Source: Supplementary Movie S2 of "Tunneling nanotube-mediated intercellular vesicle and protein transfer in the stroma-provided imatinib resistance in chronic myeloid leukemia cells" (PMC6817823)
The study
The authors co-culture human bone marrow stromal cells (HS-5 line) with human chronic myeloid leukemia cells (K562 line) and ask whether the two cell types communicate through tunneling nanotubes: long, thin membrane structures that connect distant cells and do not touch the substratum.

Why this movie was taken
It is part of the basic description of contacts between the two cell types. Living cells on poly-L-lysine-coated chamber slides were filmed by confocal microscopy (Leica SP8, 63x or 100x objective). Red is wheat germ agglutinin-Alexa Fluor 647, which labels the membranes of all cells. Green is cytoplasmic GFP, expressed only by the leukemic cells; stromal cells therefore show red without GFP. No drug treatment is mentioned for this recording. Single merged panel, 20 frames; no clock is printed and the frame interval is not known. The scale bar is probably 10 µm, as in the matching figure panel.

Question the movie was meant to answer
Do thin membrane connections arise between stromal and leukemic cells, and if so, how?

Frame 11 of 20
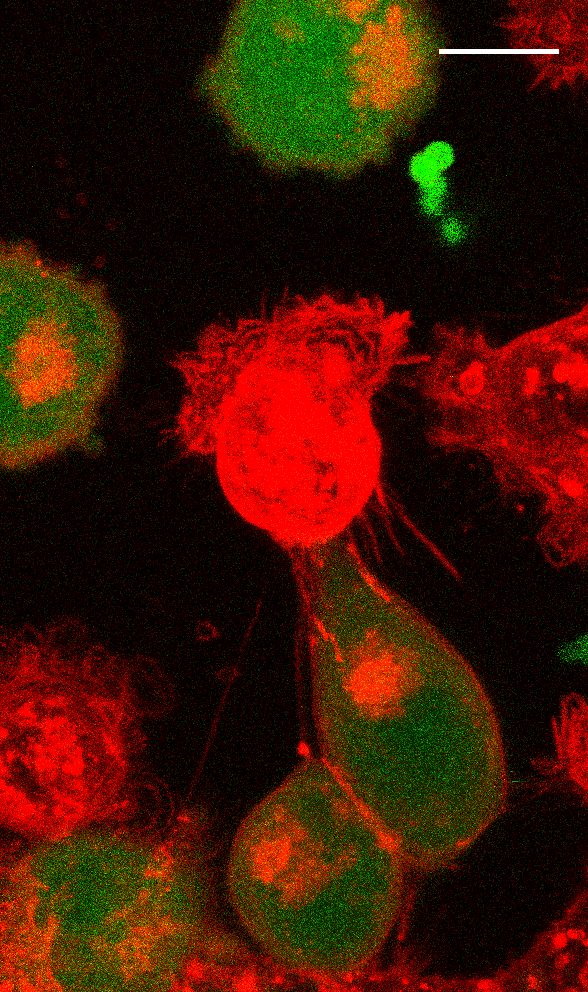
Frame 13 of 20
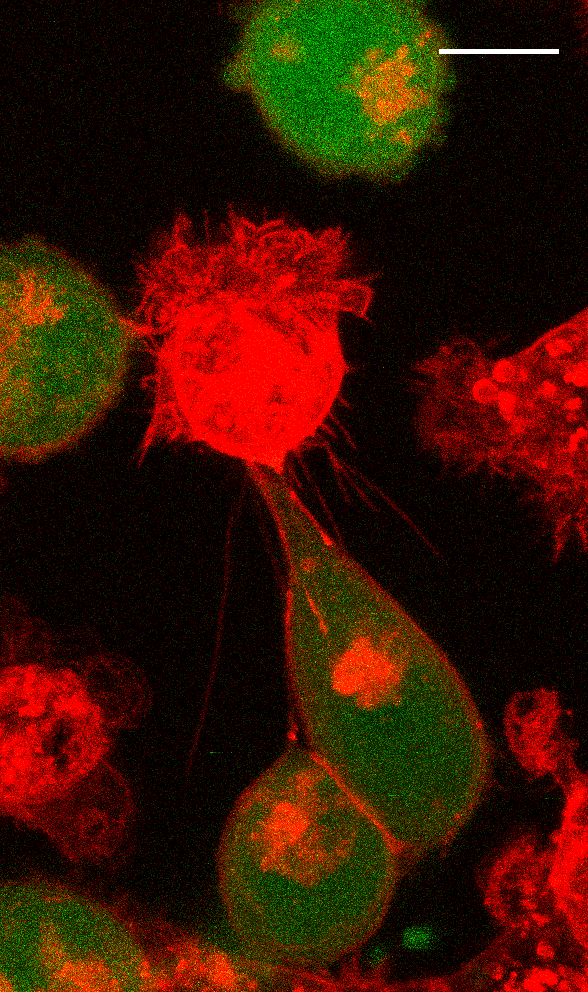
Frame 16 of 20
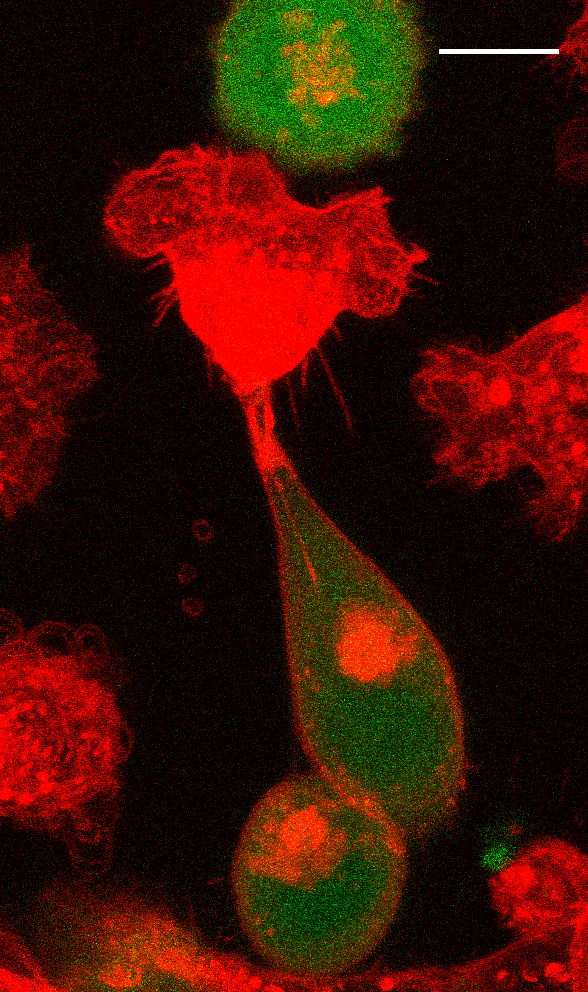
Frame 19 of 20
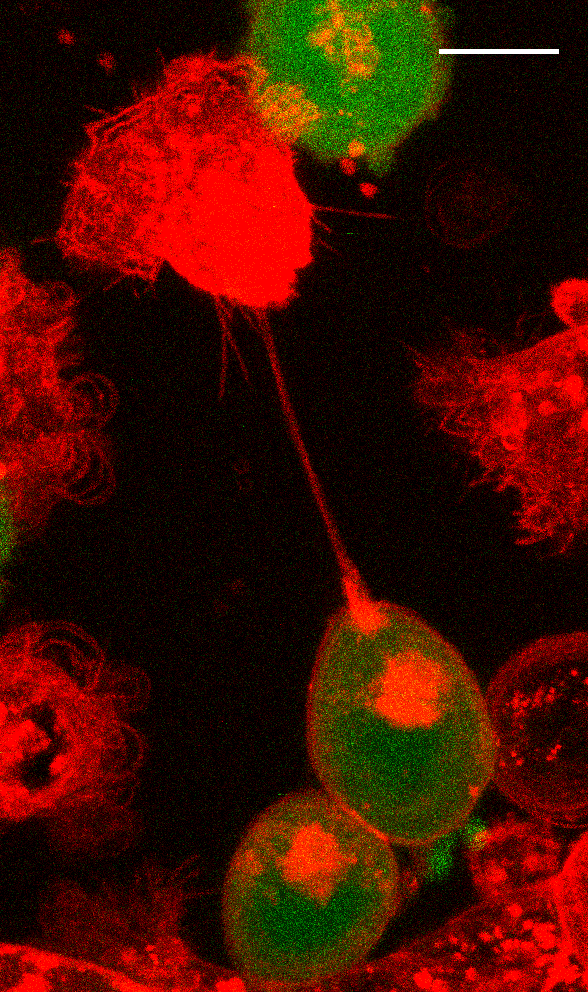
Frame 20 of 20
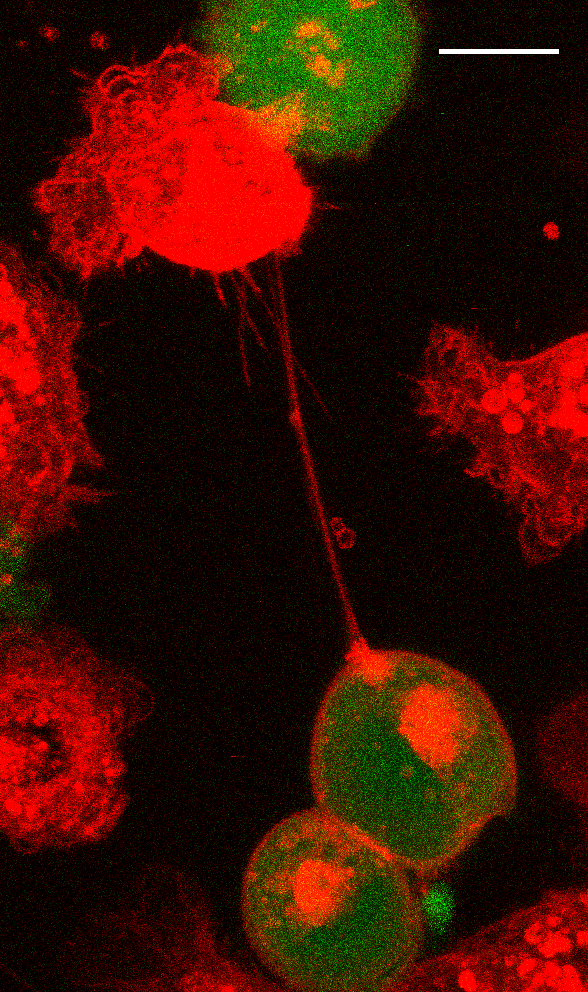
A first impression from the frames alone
The thread appears in two steps: a slowly stretched GFP-containing process, then sudden recoil that leaves a thin GFP-free thread. Seen: through frame 18 a 2–3 µm wide process with dim GFP lengthens as the stromal cell crawls away. One frame later the leukemic cell is almost round, its apex has sprung back 12–15 µm, and a thread about 0.5–0.6 µm wide without detectable GFP spans the gap. Established: pulling membrane from a tense cortex can give narrow tethers. Inference: partial failure of adhesion, or detachment of cortex from membrane, lets cytoplasm flow back while membrane stays attached. Thread formation would then depend on a failure threshold in the leukemic cell as well as on migration distance. A thread formed this way could lack actin and cargo at first.

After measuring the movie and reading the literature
Stretched cell neck snaps back, leaving a thread
In one of two leukemic cells that a crawling stromal cell left behind, a cytoplasm-filled neck was dragged out and then, within one five-minute gap between frames, the cell rounded up and left only a thin membrane thread with almost no detectable leukemic cytoplasm.

The event is real but seen once: in 1 of 2 leukemic cells that the same stromal cell leaves behind. What caused it cannot be tested with these files, which lack an actin probe, cell-specific membrane labels and fast frames.

The stromal cell crawls away and pulls the right-hand leukemic cell into a teardrop. GFP, marking leukemic cytoplasm, follows the stromal rear for about 23 µm between frames 9 and 18. From frame 13 there is a GFP neck 5-8 µm long and under 3 µm wide. In frame 16 it is a tube with bright membrane walls about 1.25 µm apart; the walls then close in, and by frame 18 the neck is about 1 µm wide at the stromal end. Thinning therefore starts before the jump.

One frame later the GFP tip has withdrawn about 21 µm and the axis ratio has fallen from 2.5 to 1.55, then 1.11. About 5 µm of this is the whole cell shifting. A thread about 0.6 µm in apparent width spans the gap. Its GFP excess is about 1.2 units against 16.6 in the preceding neck and about 50 in the cell. "GFP-free" should read "about 2% or less, not separable from bleed-through"; a lumen near 0.1 µm could look the same.

Fig. 1f supplies the missing clock: about 5 min 4 s per frame. "Sudden" means within five minutes.

Evidence against a general rule comes from the same movie. The lower leukemic cell was joined to the stromal cell by a thin red strand in frames 9-13 with no GFP neck, and a stromal-stromal neck thinned over frames 3-8 and broke without leaving a spanning thread. Neck recoil is therefore not needed for a thread.

The best reading, about 50%, is a tensed neck giving way to a membrane tether. Two rivals stay open: the leukemic tip slipped from a stromal sleeve (bright neck walls, bright patch left on the apex), or a stromal fibre was already there. In the paper 37% of 35 heterotypic tubes were stromal membrane only. The leukemic failure threshold and lack of actin are untested.

Neither other movie repeats the full sequence; S1 shows a broad contact becoming strands within one interval, without a cytoplasm marker.

The paper shows contact, stretched cell and thread and calls it dislodgement; it omits frames 14-18. The mechanics are known from neutrophil tethers. What is left as new is one view of the intermediate at whole-cell scale.

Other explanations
1) Slip from a stromal sleeve, about 25%: the leukemic tip slid out of stromal membrane and left a stromal thread. For: bright neck walls; bright patch left on the leukemic apex; 37% of heterotypic TNTs are stromal membrane only (Supp. Fig. 2, n=35); no clear leukemic GFP in the thread. Against: nothing decisive.
2) Pre-existing stromal fibre beside or within the neck, unmasked when it let go, about 18%. For: many such fibres in frames 4-16; a separate thin strand ran beside this very cell to its lower neighbour in frames 9-13 with no neck; a red line lies over the leukemic cell in frames 11-18 and is not visible in frame 19. Against: no separate strand is resolved beside the neck in frame 18, and in frames 16-17 the two lines bound GFP like walls. The first reader's refuting condition (thread already beside the process) is thus not met in the pixels but not excluded.
3) Gradual thinning without distinct failure, under-sampled at 5 min, about 5% as the whole account, although gradual thinning is measured in frames 16-18.
4) Artefact (focus, drift, gain, splice), about 2%: red background is constant over frames 11-20, gain changes fall at frames 6-10 and 11, and neighbours shift far less than the apex.
Separately, GFP may be unseen merely because the tube is thin: a rough filling estimate (assumed PSF) puts a 0.1 µm lumen with normal GFP at 2-3% of cell signal, near the limit, and a 0.2 µm lumen at 8-12%, which should show.

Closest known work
Nearest: PMC8230032 (opened in passages), neutrophil tether review. Same: protrusion stretches, then membrane separates from cytoskeleton above a threshold force and a tether flows out; composite tethers from both cells. Differs: microvillus scale, about 200 nm thick, under flow or probe pulling, not presented as TNT formation. Left as new: one whole-cell-scale instance, driven by a migrating partner, with a cytoplasm marker, in a leukemic-stromal pair.
PMC6817823 (source, opened): cell dislodgement; start, stretched and thread states only.
PMC7174938 (opened in passages): time-lapse of TNT formation by dislodgement in H28 cells, phase contrast.
PMC9551289 (opened in passages): HEK293 TNT tension and elongation; pairs separating faster than 0.5 µm/min tend to break TNTs.
PMC13237313 (opened in passages): review; order of steps in dislodgement 'not well established'.
PMC10711657 (opened in passages): names dislodgement, excludes it by micropatterning.
PMC9806176 (opened in passages): tethers pulled from existing urothelial TNTs.
PMC13105407 (searched inside, no match).
The searches made found no paper describing neck, whole-cell recoil, then drained TNT.

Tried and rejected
Drift, gain and splice checks do not explain the jump. GFP segmentation at the low threshold merged cells in several frames and failed in frame 18; at the high threshold frame 13 merged; replaced by a traced outline. Gaussian width fits failed on the wide or double-walled neck; extent at half-maximum used. Long fibres gave failed ridge snapping (red excess 1-28) and were not used as GFP controls; two fibres with red 50-54, dimmer than the thread's 84, were. The first neck trace for the lower cell stopped at once by a coding error and measured nothing; replaced by outline heights and cross-profiles, where the outline runs into the neighbouring cell right of x=305. Membrane budget from red intensity not attempted because red saturates. S1 width thresholds contaminated by neighbours from frame 6, judged by eye there.

